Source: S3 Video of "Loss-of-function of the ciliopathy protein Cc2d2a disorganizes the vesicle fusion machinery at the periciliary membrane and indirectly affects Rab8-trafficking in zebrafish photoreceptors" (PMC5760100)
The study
The authors use live imaging and electron microscopy in zebrafish larvae to study small Rab GTPases, mainly Rab8, and the ciliary transition zone protein Cc2d2a in vesicle trafficking in retinal photoreceptors.

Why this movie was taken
It is a comparison for the movies of tagged Rab8, made to check whether what is seen there could be an artefact of overexpressing a Rab. A wild-type, living, anaesthetised larva 5 days post fertilization transiently expresses mCherry-tagged Rab3aa, a different Rab, in rods under the rhodopsin promoter. Single grayscale panel: bright signal is mCherry-Rab3aa. Spinning disk microscope, 60x objective, single focal plane, 1 frame per second, displayed at 15 frames per second. The methods give 10 min recordings; this file has 450 frames, so the exact real time covered is unsure. No clock or scale bar is visible in the frames supplied. At the start a dashed line outlines one rod, synapse facing the bottom, with brackets: OS outer segment, IS inner segment, S synapse. These labels are gone by the last frame.

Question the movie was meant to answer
Where in the rods is the mCherry-Rab3aa signal, and how, if at all, does it move during the recording?

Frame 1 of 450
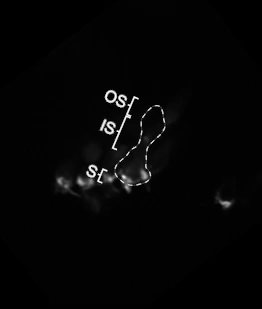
Rod photoreceptors are strongly polarised cells. The inner segment makes proteins and sends rhodopsin-laden membrane through vesicle traffic to the base of the cilium, where the transition zone, which includes Cc2d2a, controls entry to the light-sensing outer segment. At the opposite end, beyond the nucleus, the terminal releases glutamate from vesicles at a ribbon synapse. Rab GTPases help give each route its identity: in other work Rab8 is linked to ciliary delivery, whereas Rab3 in its GTP-bound form sits on synaptic vesicles (PMC4810092) and recruits effectors such as RIM. Expressing Rab3aa from the same kind of rod promoter therefore asks whether any overexpressed Rab would fill the inner segment with moving carriers, or whether each goes to its own membranes.

At the outset mCherry-Rab3aa is concentrated at the synaptic end. The outlined rod holds bright patches along its base, and neighbouring expressing rods show the same basal enrichment, in the distant rod cupped beneath a dark space that is probably the nucleus. The traced outer segment is nearly empty, and the traced inner segment carries only one faint spot, perhaps a small pool of Rab3aa-bearing membrane or out-of-focus signal. Much weaker signal also fills rounded cell bodies above the terminals and a swelling just outside the traced outer segment, so Rab3aa is not strictly confined to terminals. This distribution fits a synaptic vesicle pool with a small remainder elsewhere; one frame cannot show whether it moves.

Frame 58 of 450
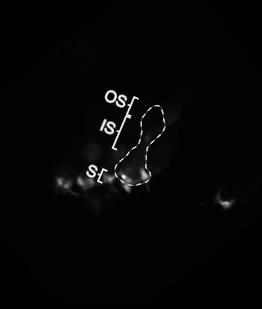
The rods keep mCherry-Rab3aa at their synaptic ends over these 57 frames, roughly a minute if each frame is one second. The basal patches of the outlined rod and the cups in its neighbours hold their places and shapes. One patch in the outlined terminal looks more compact and brighter by the end, which could be local clustering of Rab3aa membrane or just a small focus shift.

A steady pool need not mean that its vesicles are still. In other ribbon synapses vesicles are quite mobile, and Rab3 exchanges between membrane and cytosol, but single vesicles are far below the resolution here, so such turnover would leave the patch unchanged.

The faint inner segment spot stays near its starting place, and no elongated or travelling carrier appears in the sampled frames, though a quick one could pass between them. So far, overexpressing this Rab has not filled the inner segment with visible carriers.

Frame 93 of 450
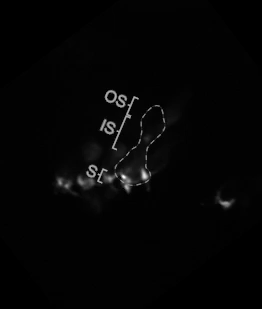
The rods again keep mCherry-Rab3aa at the synaptic end, and nothing is seen leaving or arriving over these 35 frames. In the outlined terminal, the patch on the side away from the labels becomes somewhat brighter and more compact, while its partner holds its place. More Rab3aa membrane may have gathered there, but a slight focus change would look the same, especially as the distant rod's basal cup also changes a little in outline.

The faint inner segment spot is now more informative. Motor-driven carriers typically cover about a micrometre per second, so one in transit should have left within seconds, yet this spot is in the same place in every sampled frame. It is more likely a stationary pool, perhaps Rab3aa on Golgi-related membrane, or out-of-focus signal. With the outer segment still nearly empty, the terminal remains the main site of Rab3aa, with no visible inner segment traffic.

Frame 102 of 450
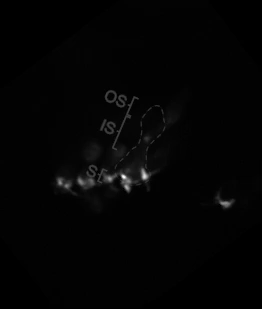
The rods hold their mCherry-Rab3aa in place at the synaptic end over these nine frames, about nine seconds at the stated rate, consistent with a vesicle pool retained in the terminal. Both patches in the outlined terminal and the distant rod's basal cup keep their positions. The faint inner segment spot also stays put, which makes a stationary pool or out-of-focus membrane more convincing than a carrier, and no travelling structure appears above the terminal.

As the drawn outline fades, the patch on the side nearer the labels appears to continue into a spot just beyond the traced base. A thin extension runs sideways from the other patch and curves up along the lower edge of a dim, oval profile beside the outlined rod, so it is probably the labelled rim of a neighbouring cell body rather than a fine process. Both were already faintly present, so they are not new growth. The distant rod, the outer terminals and the weakly labelled cell bodies keep nearly the same brightness throughout, so Rab3aa is neither recruited nor lost here.

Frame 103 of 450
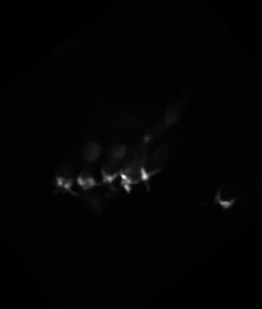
The rods did not visibly redistribute mCherry-Rab3aa in this single frame step. The terminals and the inner segment spot stay put, and what looks new is mostly structure uncovered as the outline and labels disappear.

The outlined rod's two basal patches now appear joined by a thin strand along the base beneath a hazy cell body, so they may be two sides of one terminal, cupped like the distant rod's. The patch beside the dim oval cell body also continues into that body's rim, however, so it may belong partly or wholly to this neighbour. The neighbour formerly under the synapse label has a bright centre with arms reaching upward, and a few fine processes leave other terminals sideways or toward the inner retina. Rab3aa therefore seems to follow the terminal's shape, as expected if it sits on vesicles filling it.

One of the weakly labelled rounded bodies narrows toward a terminal, so it is probably a rod cell body with a little Rab3aa. Distal to the inner segment spot, a thin strand slants out of the traced outline to a swelling that ends in a fainter, tapering tip. This looks like the apical part of a rod, inner segment and perhaps outer segment, either a neighbour's or the outlined cell's if the tracing is approximate. None of these shows a discrete moving carrier in this step.

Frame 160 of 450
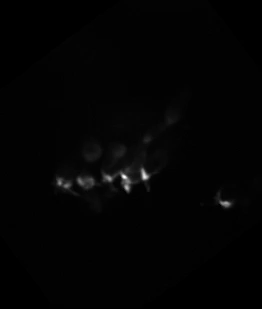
The rods keep mCherry-Rab3aa in their terminals through another 57 frames, as expected if Rab3aa stays with a retained vesicle pool. Both sides of the outlined terminal and the beaded terminal between it and its neighbour hold their places, and no carrier is seen moving from them toward the inner segment.

The inner segment spot loses about a quarter of its peak brightness and broadens without travelling, while the strong terminals change by less than a tenth. Bleaching shared by all the signal therefore cannot explain it; the spot is either tilting out of focus or its membrane is loosening. A local tilt is plausible, because the distant rod loses signal from one arm of its cup, the rim of the oval cell body beside the outlined terminal weakens, and a neighbouring terminal looks fuller and more ring-like.

One rounded body above the terminals develops a dark pocket in its distal half, surrounded by a broad labelled band. The pocket is too small to be a nucleus filling a cell body, and the second rounded body does not change, so something inside this cell may be shifting, perhaps a vacuole or an unlabelled organelle, although the signal is weak.

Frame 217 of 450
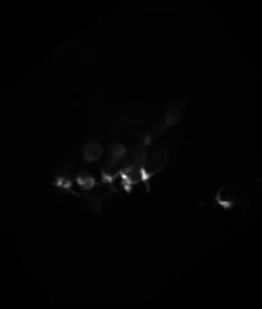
The rods keep mCherry-Rab3aa in their terminals for another 57 frames, so the synaptic pool remains anchored at cell scale even if individual vesicles or Rab molecules are exchanging within it. The bright centres of the outlined terminal and its neighbours stay in place, and no discrete carrier is seen leaving them.

The distant rod's cup shows a longer, thinner arm curving up around its dark centre. The arm lengthens early in the interval and then persists, while the bright base stays put. Rab3aa could be spreading along the terminal's edge, but more of an existing curved rim coming into focus is likelier.

The inner segment spot becomes narrower and more elongated along the cell axis without travelling, so it is not clearly dispersing, as I considered earlier. The stretch between it and the terminal brightens in place at about frames 187-205 and then goes dark again, apart from a faint bead near the terminal. A burst of small Rab3aa carriers or thin cytoplasm passing through focus would both look like this, as no bead can be followed from one end to the other. In the rounded body, the dark pocket moves from the distal half toward the centre while the neighbouring body stays the same, which suggests motion inside that cell more than focus drift of the field.

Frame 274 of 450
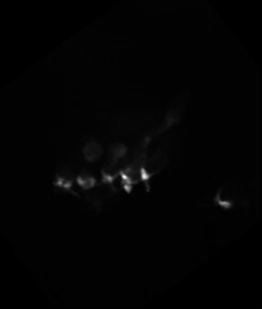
The rods still hold mCherry-Rab3aa in their terminals, and over these 57 frames no discrete carrier leaves them. Both bright sides of the outlined terminal and the neighbouring ring-like terminal keep their places and shapes, as expected of a retained vesicle pool.

The inner segment spot stays where it was, but the strand between it and the terminal changes. Until about frame 233 the spot has a short tail, and a faint bead stands near the terminal with a dark gap between. Within a few seconds the gap fills, and from about 240 to 252 a small bead sits just below the spot before it fades. Rab3aa-bearing membrane could have crept from the lower place to the upper one, but the two may equally be thicker parts of one thin strand of cytoplasm beside the nucleus, coming into focus in turn. It is at most a short local shift, not a carrier crossing the inner segment.

The distant rod's cup arm, which had lengthened earlier, is shorter and fainter again, and that reversal favours focus drift over Rab3aa spreading. The rounded body loses its dark pocket at about frames 230-240 and becomes evenly filled, while the second body beside it stays the same. The change is therefore local to that cell.

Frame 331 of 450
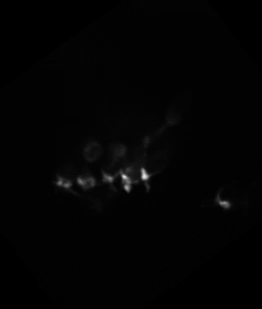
The rods continue to hold mCherry-Rab3aa in their terminals, with no discrete carrier leaving over these 57 frames. Both sides of the outlined terminal and the beaded and ring-like neighbours keep their places, so any vesicle turnover must be local and unresolved. The distant rod's base looks slightly more compact while its thin arm persists, probably another small focus change.

The inner segment spot broadens toward the terminal at about frames 320-328, when a small bead just below it merges with it. Beyond the spot, the strand sharpens and a faint brighter segment forms near its far end and creeps back toward the spot by roughly a tenth to a sixth of the strand's length over about half a minute. Creep this slow is far below motor speed, so it is more likely membrane or cytoplasm reshaping, or slight tilt, than a carrier under way. The swelling at the strand's far end, present since the outline faded, dims by about 15%. It could be the mitochondria-rich ellipsoid, with its tapering tip a weakly labelled outer segment, but the signal is too weak to decide.

The rounded body becomes uneven again, with a dark interior of a different shape from the earlier pocket, and the second body hardly changes. A nucleus simply drifting in and out of focus does not fit well; rearrangement within that cell is likelier.

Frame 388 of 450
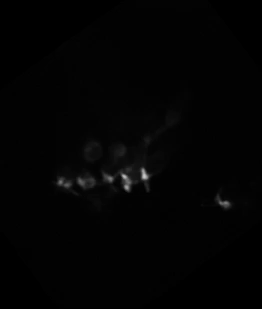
The rods show no net movement of mCherry-Rab3aa out of their terminals over these 57 frames, and the sites of strong signal are those present from the start. Both sides of the outlined terminal and its beaded and ring-like neighbours keep their positions. The terminals dim together by about 3-7%, continuing a slow decline, with no matching gain in the inner or outer segments, so bleaching or a little defocus explains this better than Rab3aa export. Rab3aa cycling on and off vesicles within each terminal would not show at this resolution.

The inner segment spot fades slightly and merges more with the strand beyond it. A faint brighter segment stands about halfway along that strand and hardly moves, and another bead lingers near the terminal. Beads that stay for tens of seconds are more like thickenings of a weakly labelled cytoplasmic route than carriers in steady transit. The swelling at the strand's far end loses its faint rim, so Rab3aa need not lie only around its edge. One rounded body now shows bright granules in a crescent around a darker area, while its neighbour stays smooth.

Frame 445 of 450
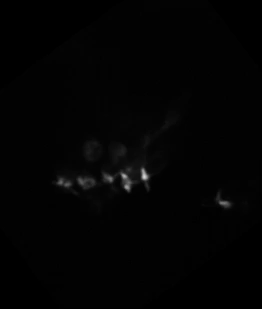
The rods end the recording much as they began, with mCherry-Rab3aa concentrated in their synaptic terminals and no resolved carrier leaving over these 57 frames. Both sides of the outlined terminal and the beaded and ring-like neighbours keep their places, as expected if Rab3aa marks a retained vesicle pool. The distant rod's base flattens and its arm straightens slightly, probably from tilt or focus drift.

The weak apical signal is less still. At about frames 394-404 a faint bright segment in the strand beyond the spot shifts toward the swelling by roughly a fifth of the strand's length, and then cannot be separated from the swelling's base. It could be a small Rab3aa-bearing membrane moving away from the synapse, or a brighter patch of strand changing focus. The inner segment spot fades by about a third and spreads, and the swelling dims by about 14%, while the terminals lose no more than about 5%. The spot may be dispersing or leaving the focal plane, so a small membrane pool there remains possible. One rounded body becomes more mottled and slightly brighter, which is again local to it.

As a control, these rods show that overexpressing a Rab is not enough to fill the inner segment with large moving carriers. Rab3aa's own membrane targeting probably keeps it at the synapse. This does not exclude artefacts specific to Rab8, or fast, dim or out-of-plane Rab3aa vesicles.

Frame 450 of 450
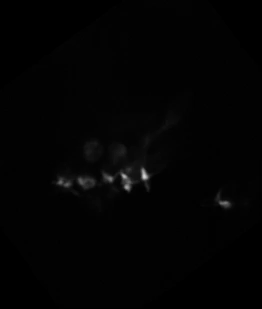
The rods did not visibly redistribute mCherry-Rab3aa over these last five frames, about five seconds at the stated rate. Every frame is available here, so a bright carrier moving at about a micrometre per second in the focal plane should appear as a stepwise shift. None leaves the terminals or advances along the faint inner segment strand, and the slight brightness changes are no larger than frame-to-frame flicker. This closes the sampling gap only for this short stretch; small vesicles could still move unresolved.

The ring-like terminal keeps its darker centre throughout, so Rab3aa is unevenly distributed within it. In other work, rod terminals fold around invaginating bipolar and horizontal cell processes, and the centre may be such a pocket, though a single plane cannot show this. A vesicle pool around it would suit Rab3aa's presynaptic role. The control therefore ends with a stable, mainly synaptic Rab3aa distribution.

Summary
Rods separate their membrane traffic: one route supplies the outer segment through the cilium, while vesicles in the synaptic terminal release glutamate. In other work, GTP-bound Rab3 sits on synaptic vesicles (PMC4810092). Here the rods hold mCherry-Rab3aa mainly in their terminals throughout, nominally about 7.5 min at one frame per second, though the real duration is uncertain.

At the start, the outlined rod has two bright basal sites and its neighbours similar basal patches or cups. As the outline fades (frames 102-103, about 1.7 min), a thin basal strand appears to join the two sites, perhaps within one cupped terminal, although one site also meets the rim of a neighbouring cell body. From frame 103 to 445 the terminals stay in place and dim slowly by about 6-28%, while the inner segment spot loses roughly two thirds of its peak. Around the spot, faint beads come and go: the strand toward the terminal brightens in place (frames 187-205), its gap fills (about 235), and a faint segment of the distal strand shifts toward the swelling (about 394-404). Vesicles or Rab3aa molecules may still exchange within terminals, unresolved.

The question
The rods concentrate mCherry-Rab3aa at the synaptic end, with only weak signal in cell bodies, the inner segment region and a distal swelling, and almost none in the traced outer segment. Frames 1, 103, 217, 331 and 450 all show it. Movement is limited: no terminal visibly releases or receives a carrier, and no bright carrier crosses the inner segment after frame 103, when the drawn outline no longer hides it. In the companion wild-type Rab8a recording, bright puncta repeatedly run up and down the inner segments; nothing comparable occurs here. Small shifts of faint beads in one weakly labelled strand are seen, and focus cannot be excluded as their cause. A moving bead much dimmer than the strand itself could be missed, as could fast or out-of-plane ones. As a control, Rab3aa shows that overexpressing a Rab need not create large inner segment carriers, but it cannot exclude Rab8-specific artefacts.

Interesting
Rab3aa forms a ring around a darker centre in one terminal (clear in frames 217-450) and a cup beneath a larger dark space in the distant rod. Vesicles may surround invaginating bipolar and horizontal cell processes in the ring, whereas the cup's dark space could be a nucleus. Confidence is moderate for the pattern, low for its cause. Z-stacks with ribbon, postsynaptic and nuclear markers would test this.

Thin processes leave a few terminals, sideways from the distant rod and obliquely from the farthest neighbour on the label side, and last for minutes. They could be telodendria, which rods as well as cones possess in lower vertebrates (PMC8370920). The line running sideways from the outlined terminal is instead probably the rim of an oval cell body. Confidence is moderate that the processes are real, low on identity. A membrane marker in sparsely labelled rods, plus photobleaching recovery, would help.

The faint strand reaches a swelling with a tapering tip beside, rather than inside, the traced outer segment, at about the same distance from the synapse. The outline may be approximate, or this may be another rod. Confidence is low. Membrane, mitochondrial and cilium markers would identify it; a GDP-locked Rab3aa would test whether the weak signal is soluble.

One rounded body changes inside over minutes, from a dark pocket that shifts (about 140-230) to even filling (about 240-270) and then a granular crescent (300-450), while the body beside it barely changes. Field-wide focus drift does not explain this easily; organelles moving or the cell turning might. Confidence is moderate that it is local, low on cause. A nuclear marker and z-stacks would decide.

